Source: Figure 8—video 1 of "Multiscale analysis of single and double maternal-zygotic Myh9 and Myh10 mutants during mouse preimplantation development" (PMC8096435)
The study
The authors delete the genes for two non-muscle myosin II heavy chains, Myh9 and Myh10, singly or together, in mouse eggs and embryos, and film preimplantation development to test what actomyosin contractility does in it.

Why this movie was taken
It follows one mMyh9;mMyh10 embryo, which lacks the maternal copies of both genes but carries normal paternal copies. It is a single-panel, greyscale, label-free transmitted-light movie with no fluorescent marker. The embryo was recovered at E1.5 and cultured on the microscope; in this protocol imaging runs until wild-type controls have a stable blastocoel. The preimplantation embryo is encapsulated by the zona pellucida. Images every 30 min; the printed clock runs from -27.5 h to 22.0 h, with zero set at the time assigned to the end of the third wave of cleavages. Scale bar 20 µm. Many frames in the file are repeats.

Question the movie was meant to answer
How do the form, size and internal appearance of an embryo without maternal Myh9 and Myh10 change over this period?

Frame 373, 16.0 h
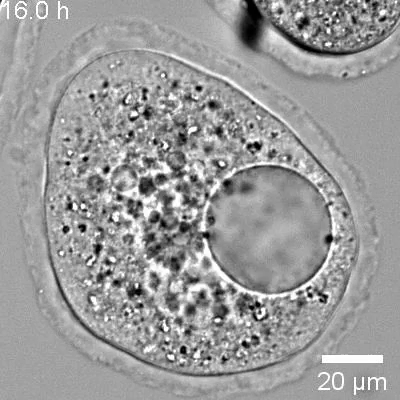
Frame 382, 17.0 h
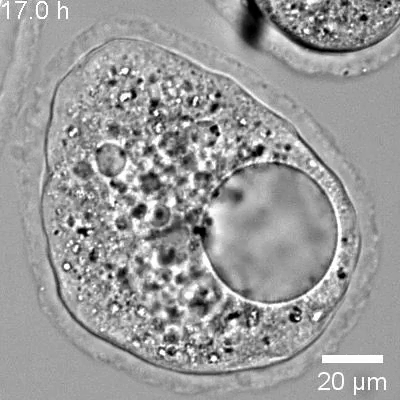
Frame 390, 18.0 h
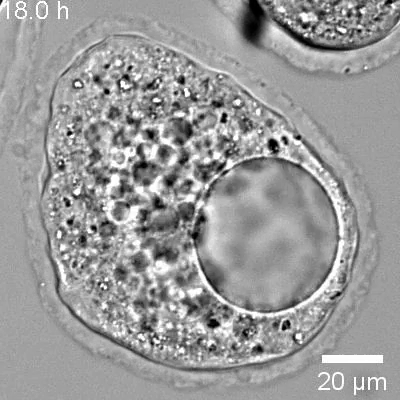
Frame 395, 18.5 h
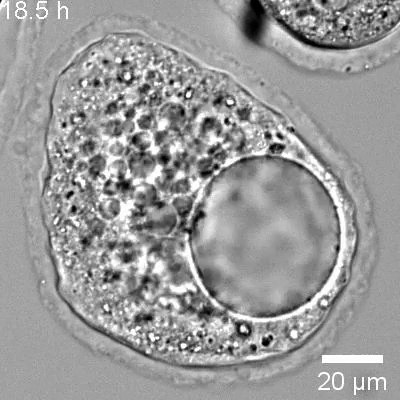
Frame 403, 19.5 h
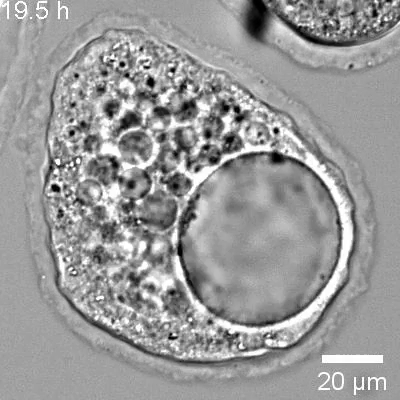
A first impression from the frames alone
A single cell builds a dominant, eccentric lumen-like vacuole without any cell-cell contact. Seen: no vacuole at 12.0 h, one near the cell centre at 12.5 h, then steady growth to about 65 µm at 22.0 h, lying against one flank. Inference: fluid transport that normally inflates the blastocoel across an epithelium may run on internal membranes, so accumulating fluid and choosing one large off-centre lumen may need neither stable division nor junctions. Degenerative vacuolation is the main alternative and cannot be excluded without markers.

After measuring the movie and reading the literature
Undivided mouse embryo inflates one large internal vacuole
A mouse embryo that cannot divide stably still fills with fluid at the blastocyst stage by inflating one big off-centre vacuole inside its single cell, which is the result the source paper itself reports and explains.

What could not be tested comes first: no pump inhibitor, viability dye, full 3D stack or pump stain of this very embryo is available, so mechanism rests on the paper's sibling embryos.

The observation is real in 1 of 1 embryo. Lacking maternal Myh9 and Myh10, it shows no vacuole at 12.0 h and a spherical one near the cell centre at 12.5 h, which enlarges against one flank at 20 of 20 later distinct time points. A ray-based edge fit gives 18.5 µm at 12.5 h, 39.1 µm at 15 h, 51.1 µm at 18 h and about 67 µm at 22 h; volume, assuming a sphere, rises almost linearly to 20.5 h. The offset from centre grows from about 5 to 25 µm by 15 h, then holds. A focus change makes the last three sizes uncertain.

Two phrases need trimming. The cell was two-lobed from -2.5 to 0.5 h before fusing back (supplied sheets), and a furrow formed and regressed at 10.5 h; only the filling happens in one undivided cell. And one dominant vacuole is not a rule: small compartments follow from about 14.5-15 h here; a fused wild-type embryo holds several, the largest about 47 µm and others 27-30 µm; by eye one vacuole clearly dominates in 2 of 5 single-celled mutants in Figure 7 and 0 of 1 in Figure 3-figure supplement 1. In multicellular double mutants the large cavity mostly forms between cells.

The best explanation is that the blastocoel pump programme runs on internal membranes. The paper shows ATP1A1 and AQP3 on vacuole membranes, CDX2 in giant nuclei of this embryo after filming, and vacuoles in fused wild-type embryos growing at control rates. That the pumps cause the filling is inferred. Against it: lower CDX2, swelling hours before a visible vacuole, and round compartments of unknown kind in the fused embryo from its first frame. Degeneration remains possible, since vacuoles accompany cell death in an adhesion mutant, but a furrow attempt two hours earlier, steady filling and intact nuclei argue against it.

Novelty is low. The abstract states that single-celled embryos accumulate fluid in increasingly large vacuoles, cell-autonomously; Figure 8A prints this vacuole, and the Discussion argues that junctions are not needed and calls it a vacuole, not a lumen. Left over are single-embryo, single-plane details: the diameter curve, the shift to the flank and the timing after the failed furrow.

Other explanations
1. Degenerative vacuolation, about 0.1. For: vacuolation accompanies caspase-positive dying outer cells in NcEc cadherin mutants (PMC3315466), vacuoles on days 3-4 are associated with poorer human embryo outcome (PMC9627164), and this cell ends heavily vacuolated. Against: a furrow attempt 2 h before onset, steady filling, intact CDX2 nuclei at fixation, pump proteins on vacuoles of siblings, vacuoles in a fused wild-type cell. The deciding test, a viability dye, was not done.
2. Cavity open to the outside or between thin cells, about 0.03. Against: a complete cytoplasmic rim in plane and an F-actin section showing one cell. No 3D stack was seen.
3. Focus or optical artefact, below 0.01: it persists over 20 distinct images and is seen after fixation.
Compatible sub-mechanism, about 0.12, not an exclusive rival: internalised furrow or contact membrane seeds the main vacuole, and pumping inflates it. For: onset about 2 h after the regressed furrow. Against: the vacuole is first seen centrally while the furrow was at the margin, nothing links the two between frames, and the fused embryo makes vacuoles with no clear furrow seen.

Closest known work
Nearest: PMC8096435, the source paper (opened): the same embryo, observation and explanation; what is left as new is only the kinetics and position of this one vacuole. PMC6912163 (opened at passages): cytoplasmic vesicles secreted between cells contribute to the early mouse blastocoel; same idea of an intracellular fluid source, but multicellular and extracellular. PMC13287814 (opened at passages): V-ATPase needed for intracellular vacuoles and cavitation in blastoids and for cavitation in mouse and human blastocysts; later, multicellular. PMC3315466 (opened at passages): vacuolated, caspase-positive outer cells when the E-cadherin ectodomain is replaced; supports the degeneration rival. PMC9627164 (opened at passages): vacuolisation of human embryos on days 3-4, clinical associations only. PMC8899973 (opened): correction, not relevant to the finding.

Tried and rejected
A first unseeded circle search locked on to granules and was discarded; a seeded search and a free ray fit replaced it. I looked for a cavity between cells (complete cytoplasmic rim in plane), a focus artefact (only from 21.0 h), and a universal single dominant vacuole (not supported by the fused embryo, three of five Figure 7 panels, or Figure 3-figure supplement 1). Vacuole filling alone does not account for all swelling: the cell grows from 1.5 to 8.5 h before a vacuole is visible. My first reading that small vacuoles start only at 16 h was corrected to about 14.5-15 h after enlarging the frames. Literature searches on cleavage arrest and vacuoles brought up no closer open paper.

